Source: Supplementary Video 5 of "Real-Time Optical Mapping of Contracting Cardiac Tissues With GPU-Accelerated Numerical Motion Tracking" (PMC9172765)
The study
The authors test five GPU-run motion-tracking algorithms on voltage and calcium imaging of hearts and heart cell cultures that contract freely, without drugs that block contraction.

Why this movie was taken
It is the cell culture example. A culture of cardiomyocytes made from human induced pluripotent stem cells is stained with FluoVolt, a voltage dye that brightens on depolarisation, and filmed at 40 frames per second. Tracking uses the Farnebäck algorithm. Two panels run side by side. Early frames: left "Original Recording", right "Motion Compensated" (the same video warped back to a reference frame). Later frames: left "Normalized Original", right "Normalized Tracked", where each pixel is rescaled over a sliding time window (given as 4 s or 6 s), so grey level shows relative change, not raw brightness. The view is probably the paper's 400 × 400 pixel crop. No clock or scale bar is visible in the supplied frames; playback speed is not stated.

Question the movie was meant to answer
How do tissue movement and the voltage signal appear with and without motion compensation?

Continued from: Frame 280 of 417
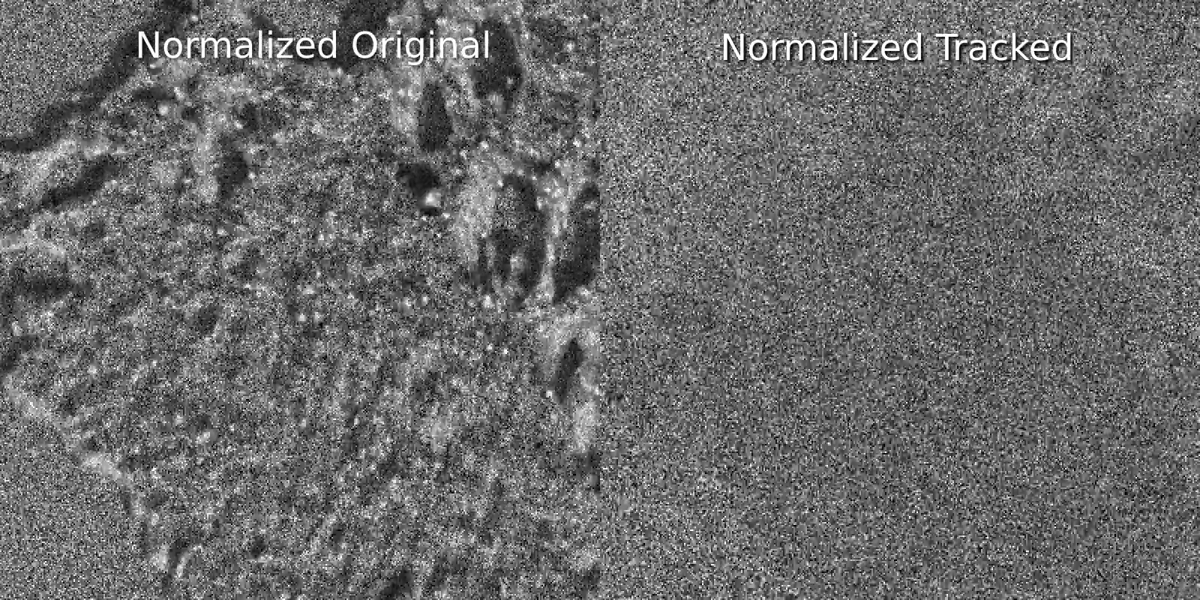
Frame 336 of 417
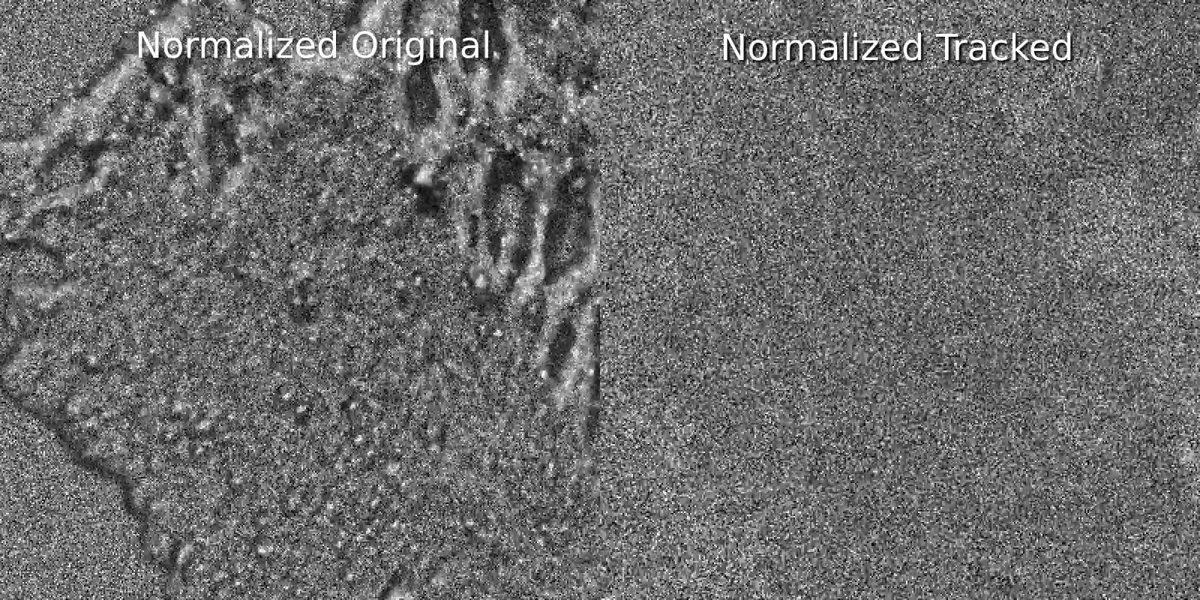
The cardiomyocyte sheet completes another one-to-one cycle: one action potential, one contraction, then partial recovery. FluoVolt brightens again from the upper right around frame 306, about 48 frames after the previous wave, while tissue near the gaps has hardly left its far-left resting position. The main downward pull follows as the signal crosses the middle, and peaks as only the lower-left cells remain faintly bright. The repeated route supports a stable source beyond the upper right, either pacemaker-like cells or pacing.

The voltage signal then disappears while the tissue is still held down, and no further wave arrives in the remaining fifteen or so frames, more than twice as long as each patch was depolarised. That pause probably lets sodium channels recover throughout the sheet; this front crosses without visible block or re-entry.

By the end, the cells have mostly risen but not finished swinging left, yet the faint patch beside the right-hand gaps is already back. Its return as the tissue rises, without steady growth before the last upstroke, favours uncorrected motion or uneven illumination over pacemaker depolarisation, though a small voltage component remains possible.

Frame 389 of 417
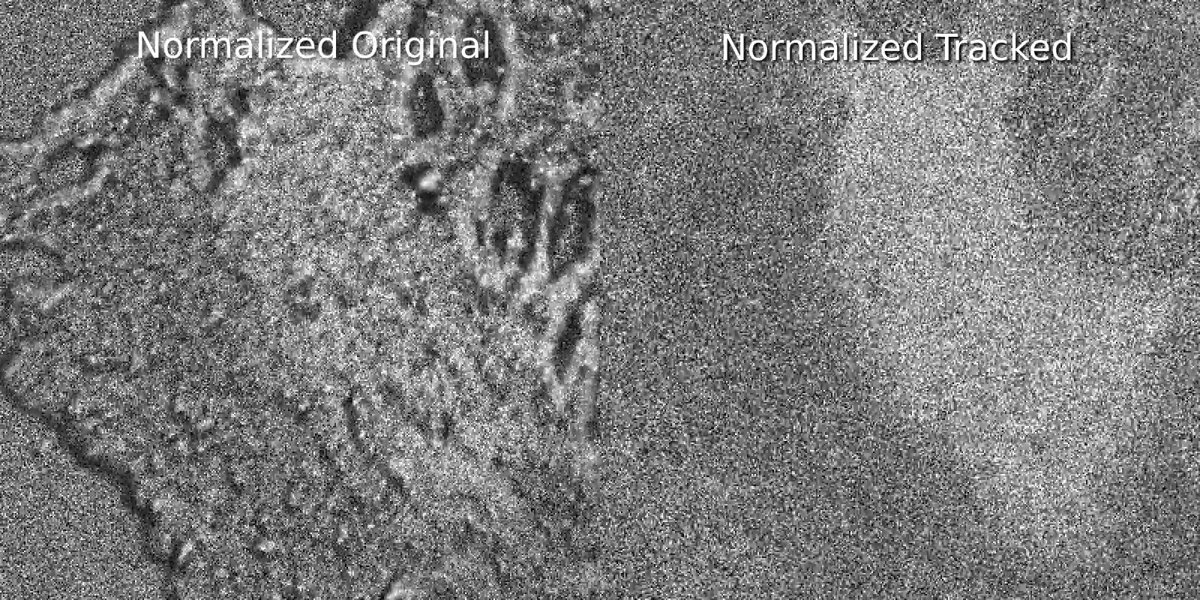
The cardiomyocyte sheet is excited early, completes that beat and then starts another by the same route. FluoVolt rises in the upper right around frame 339, only about 34 frames after the last wave, before the cells have finished swinging left. It crosses to the lower-left cells and fades before the tissue has risen. The next wave enters around frame 382, about 43 frames later, and is now midway across. The route is stable but the rhythm is not, so the source beyond the upper right is probably spontaneous rather than steadily paced.

After the short pause the front crosses about a tenth more slowly than the waves that followed longer pauses, yet each patch stays depolarised for about the same six frames. Incomplete recovery of sodium channels would slow conduction this way. The front still reaches every part of the sheet, so the margin for conduction was not exceeded.

The depolarised band is narrower than the view: cells on the left are not yet excited while the upper right cells have already dimmed. The action potential's wavelength, its speed times its duration, is therefore shorter than this piece of sheet. The roughly parallel front and tail suggest fairly uniform duration, and no re-entry appears.

The faint patch beside the right-hand gaps was weakest near peak shortening and returned as tissue relaxed, again favouring a motion or illumination residue. Rightward stretch again precedes activation of the left cells.

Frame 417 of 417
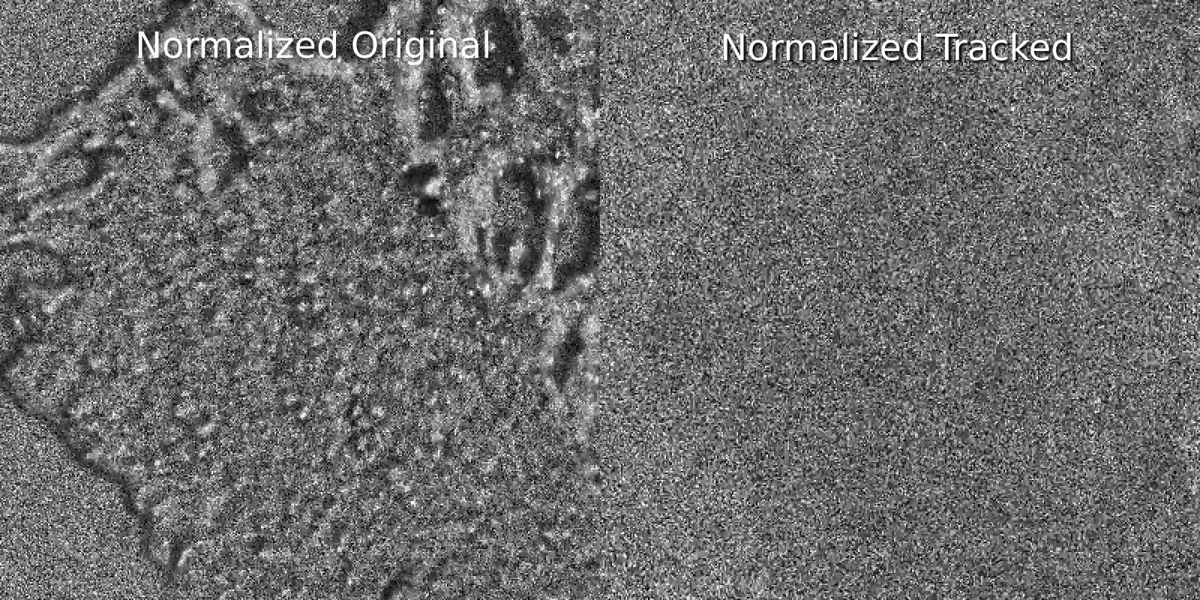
The cardiomyocyte sheet finishes its last beat with excitation again ending well before mechanical recovery. The FluoVolt band sweeps into the left and lower cells within about five frames. Four frames later only a faint lower-left remnant remains, and by about frame 403 even that has gone. The voltage signal stops at the tissue edge, leaving the empty dish dark, and no second front returns.

The cells reach their lowest position as that remnant fades, then rise slowly. The lower-left edge, pushed outward over the dish at peak, is drawn inward again while tissue near the gaps is still held rightward. This supports the idea that pull across the sheet outlasts pull along the gaps, probably because calcium clearance and crossbridge release finish at different times in different cells.

Without compensation the wave is visible across the evenly stained middle, but movement dominates at gaps and margins. The movie ends before the final leftward recoil and the next action potential.

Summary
The cardiomyocytes form one electrically and mechanically coupled sheet. The movie shows the same stretch of recording twice: raw in frames 1-209, then rescaled to relative change in frames 210-417, where each frame repeats the one 208 earlier. It therefore holds five beats, not ten. Action potentials enter from beyond the upper right (around frames 5, 50, 98, 131 and 174, and again at 213, 258, 306, 339 and 382), probably spread through gap junctions, and trigger calcium-driven shortening. Each crosses in about 10-11 frames and leaves each patch depolarised for about six.

Contraction follows the same order. Early-excited tissue near the gaps shortens and draws the sheet right (frame 11). Late-excited central and lower cells then shorten by 6-9% along the gaps' axis and pull it down (by 22), stretching the tissue around the gaps. The sheet rises (by 32), then swings left (by 43). The last voltage signal fades as the tissue reaches its lowest point, so contraction outlasts excitation, probably because calcium clearance and crossbridge release are slower. Intervals between beats are uneven: 45, 48, 34 and 43 frames, or 0.8-1.2 s if each movie frame is one camera frame. The sheet recovers without visible tearing or re-entry. The recording ends during the fifth relaxation.

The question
The movie answers this clearly for the wave's route, but only partly for signal accuracy. Without compensation, gaps and the bright spot shift (frames 1 and 32), and normalisation turns this motion into paired dark and bright edges (frames 210, 280 and 417). The voltage wave is still visible in evenly stained middle tissue, but motion dominates near gaps and margins. With compensation, landmarks stay aligned and the wave's entry, spread and fading become readable (frames 212-230, 258-273, 306-321, 339-356 and 382-400). The wave is already present in the raw compensated view as a brightening of about a tenth, but is easily overlooked by eye; rescaling makes it obvious. A margin band and right-hand patch (frame 210) are probably residual artefacts. With no contraction-blocked control in the movie, true action potential shape and duration remain unverified.

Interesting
First, cells at the left margin are drawn rightward before the wave reaches them, and the first-excited tissue near the gaps is later stretched by about 15% in area. Active cells probably stretch resting neighbours, which could alter their force or excitability. I am confident of the order, not of any effect. Strain maps aligned to local activation, with and without a contraction blocker such as blebbistatin, would test this.

Second, the beat after the shortest interval conducts about a tenth more slowly, with unchanged action potential duration and undiminished shortening. Incomplete sodium channel recovery could explain it, but this is one early beat. The uneven rhythm favours a spontaneous source over regular pacing. Pacing at stepped intervals would measure the recovery curve. The front also advances somewhat faster along the gaps' long axis than across it; cell alignment or simply an oblique, curved front could cause this. Pacing from several sites would separate these.

Third, rightward tension outlasts downward tension, so recoil takes a different path from contraction. By then the central and lower-left cells have almost regained their length while the whole sheet is still displaced right, most of all near the gaps, so a pull from beyond the right edge is more likely than slow relaxation of these cells. The delay is well supported; its source is not visible. Wider-field voltage, calcium and strain imaging would find it.

